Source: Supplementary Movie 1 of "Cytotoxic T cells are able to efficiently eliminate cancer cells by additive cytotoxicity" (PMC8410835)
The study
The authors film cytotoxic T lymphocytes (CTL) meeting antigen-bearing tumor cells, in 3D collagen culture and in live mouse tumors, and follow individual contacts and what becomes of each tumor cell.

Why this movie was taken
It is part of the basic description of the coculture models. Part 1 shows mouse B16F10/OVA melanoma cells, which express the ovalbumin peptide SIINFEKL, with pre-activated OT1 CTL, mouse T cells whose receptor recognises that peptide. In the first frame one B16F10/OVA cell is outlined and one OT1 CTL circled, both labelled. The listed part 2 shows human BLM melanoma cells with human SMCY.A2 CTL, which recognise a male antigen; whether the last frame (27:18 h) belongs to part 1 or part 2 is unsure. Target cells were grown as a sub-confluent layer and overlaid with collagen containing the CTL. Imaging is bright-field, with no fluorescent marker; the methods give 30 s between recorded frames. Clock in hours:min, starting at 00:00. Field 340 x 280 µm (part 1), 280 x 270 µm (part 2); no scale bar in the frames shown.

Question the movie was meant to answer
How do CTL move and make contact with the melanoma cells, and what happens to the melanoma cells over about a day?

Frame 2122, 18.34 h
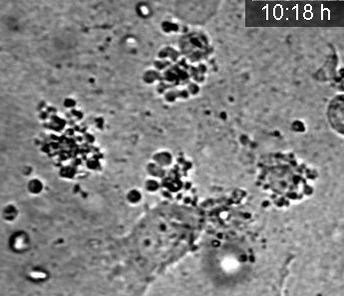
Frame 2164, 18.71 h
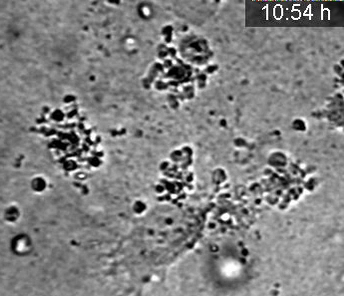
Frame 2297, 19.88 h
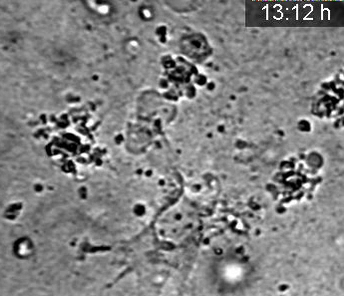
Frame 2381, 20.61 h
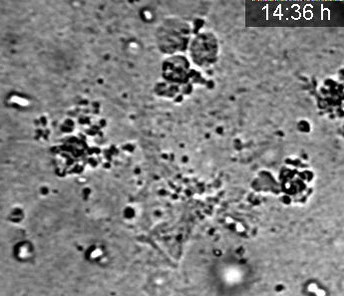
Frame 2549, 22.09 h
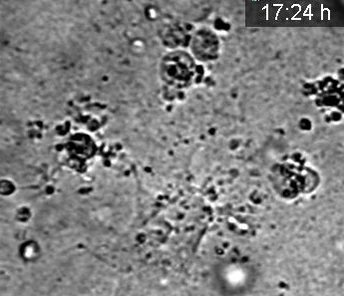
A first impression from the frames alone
A living tumor cell appears to haul a killed neighbour to a corpse cluster. Seen: the central corpse stays put for hours, swells, then moves about 45-50 µm within roughly 18 minutes. A curved strand joins it to the lower BLM cell at 13:12, and by 13:54 it lies against the upper corpses, which now form a group of three. Earlier, the flat cell's core and balloon moved about 40 µm within six minutes toward the upper-right spindle cell after that cell had collapsed. Established: spread cells can drag attached particles by retrograde flow and by extending or retracting processes. Inference: corpses stay tethered to neighbours and are relocated, so corpse positions no longer mark where cells were killed. If general, transport would redistribute antigen and debris and could bias CTL search. A CTL pulling the corpse, or a common collagen strand contracting, remains possible.

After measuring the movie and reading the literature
One killed tumor cell moves 115 micrometres
Hours after becoming a still, blebbing corpse in a T cell culture, one of seven such melanoma bodies swelled a clear balloon, travelled about 115 µm in some 40 minutes away from a living neighbour, and stayed beside two other corpses; what moved it is unknown.

The cause of this movement could not be tested: nothing is labelled and views are six minutes apart. What can be said concerns one body out of seven.

In part 2 of the movie human melanoma cells are killed one after another by T cells. A body near the centre, blebbing since about five hours, lies almost still beside the last spread cell. At about 12:54 it swells a clear balloon and leaves. It goes upward, balloon first, and by 13:30 has settled against two older corpses. Its core covers about 116 µm, mostly within 30 minutes. Small specks beside the route hardly move and optical landmarks stay put. A test for sites that empty finds this event and one earlier jump, and nothing at six other corpse sites. A simpler tracker missed the known move and was discarded. So the relocation is real and larger than first described, but rare in this field.

The first reader proposed hauling by a living cell. Retraction or retrograde flow would bring the corpse toward that cell; it went away from it. A strand does exist. A dark edge lies behind the corpse at departure, a stalk is visible at 13:12 and a tapering grey process at 13:18-13:24; later it is gone while the corpse remains. This fits pushing better than pulling. Against that, at 13:06, with the corpse already on its way, no process is seen, and a bead patch against the same cell never relocated.

Two other engines are nearly as likely. T cells here reach about 6 µm/min and linger on dead bodies, and T-cell-like objects lie at start and destination, though none can be followed between. And the balloon leads, as if the body were not fully inert; blebbisomes are a smaller relative. Ballooning is not sufficient: a later ballooned corpse stayed.

The earlier jump of about 51 µm runs up and left, not as claimed, with a T-cell-like rod alongside soon after. Three other movies show no relocation, but only one corpse there was tracked and none contains these human cells.

The source passages and figures checked do not mention corpse transport. Pushing of apoptotic cells by 'epithelial arms' is known in zebrafish; what is left as new is one long relocation in a melanoma and T cell culture. For this corpse, at least, its final position is not where it died.

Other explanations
(1) A CTL moved it (about 27%). FOR: the paper's CTL speed trace peaks near 6 µm/min, like the corpse; CTL stay on dead bodies ('necrophilic phase'); a dark rod-like band at the corpse's rear at 2281-2287 is unlabelled and a bright elongated body overlies the destination at 2305; a CTL-like rod flanks the earlier jump. AGAINST: no CTL can be followed with the corpse; objects cannot be linked at 6 min sampling. (2) Self-propelled or pressure-driven movement of a body not fully inert, or a blebbisome-like fragment (about 27%). FOR: the balloon leads at 2281-2311; 2 of 2 displaced bodies carried a large balloon; blebbisomes are motile, balloon-bearing and pictured from B16-F1. AGAINST: balloon about 25 µm plus core exceeds the reported 20 µm maximum; the right corpse also ballooned (2509-2659) and its site never emptied. (3) Pulling or elastic release by an unseen strand at the upper cluster (about 8%). AGAINST: over 30 min in several steps, and the upper corpses do not shift toward it. (4) Drift, splice or bulk gel contraction (under 3%), against checks.

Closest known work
Nearest: PMC13522565 (opened, passages): zebrafish epithelial 'arms' push apoptotic cells and disperse them without motility of the dead cell; it credits Hoijman et al., Nature 2021 (not found in search, not opened). Same: corpse displacement with a neighbour's protrusion in line. Differs: embryo epithelium, force shown there and not here. LEFT AS NEW: one over-100 µm relocation of a human melanoma corpse in a CTL collagen culture. PMC12528690 (opened, passages): apoptotic cells leave a substrate-bound footprint; same: material left at the death site; differs: no such transport. PMC12540046 (opened, passages): motile blebbisomes; same: balloon-bearing movement; differs: up to 20 µm, nucleus-free. PMC4490561 (abstract only): beads-on-a-string protrusions; possible relation to the beads. PMC8410835 (source, opened): CTL stay on corpses; no transport in passages read.

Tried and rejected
Drift, repeated frames and whole-gel movement: not supported. Kymograph: stationary specks, too coarse at 6 min to time the process front. Corridor texture statistics: did not separate process from debris. Blob-centroid tracker: failed its positive control, discarded. Template tracks with low scores (central before, right, two B16 corpses): discarded. Arrival-site test: no clear gain. Intermediate frames: unavailable. The first reader's direction for the earlier event: rejected.

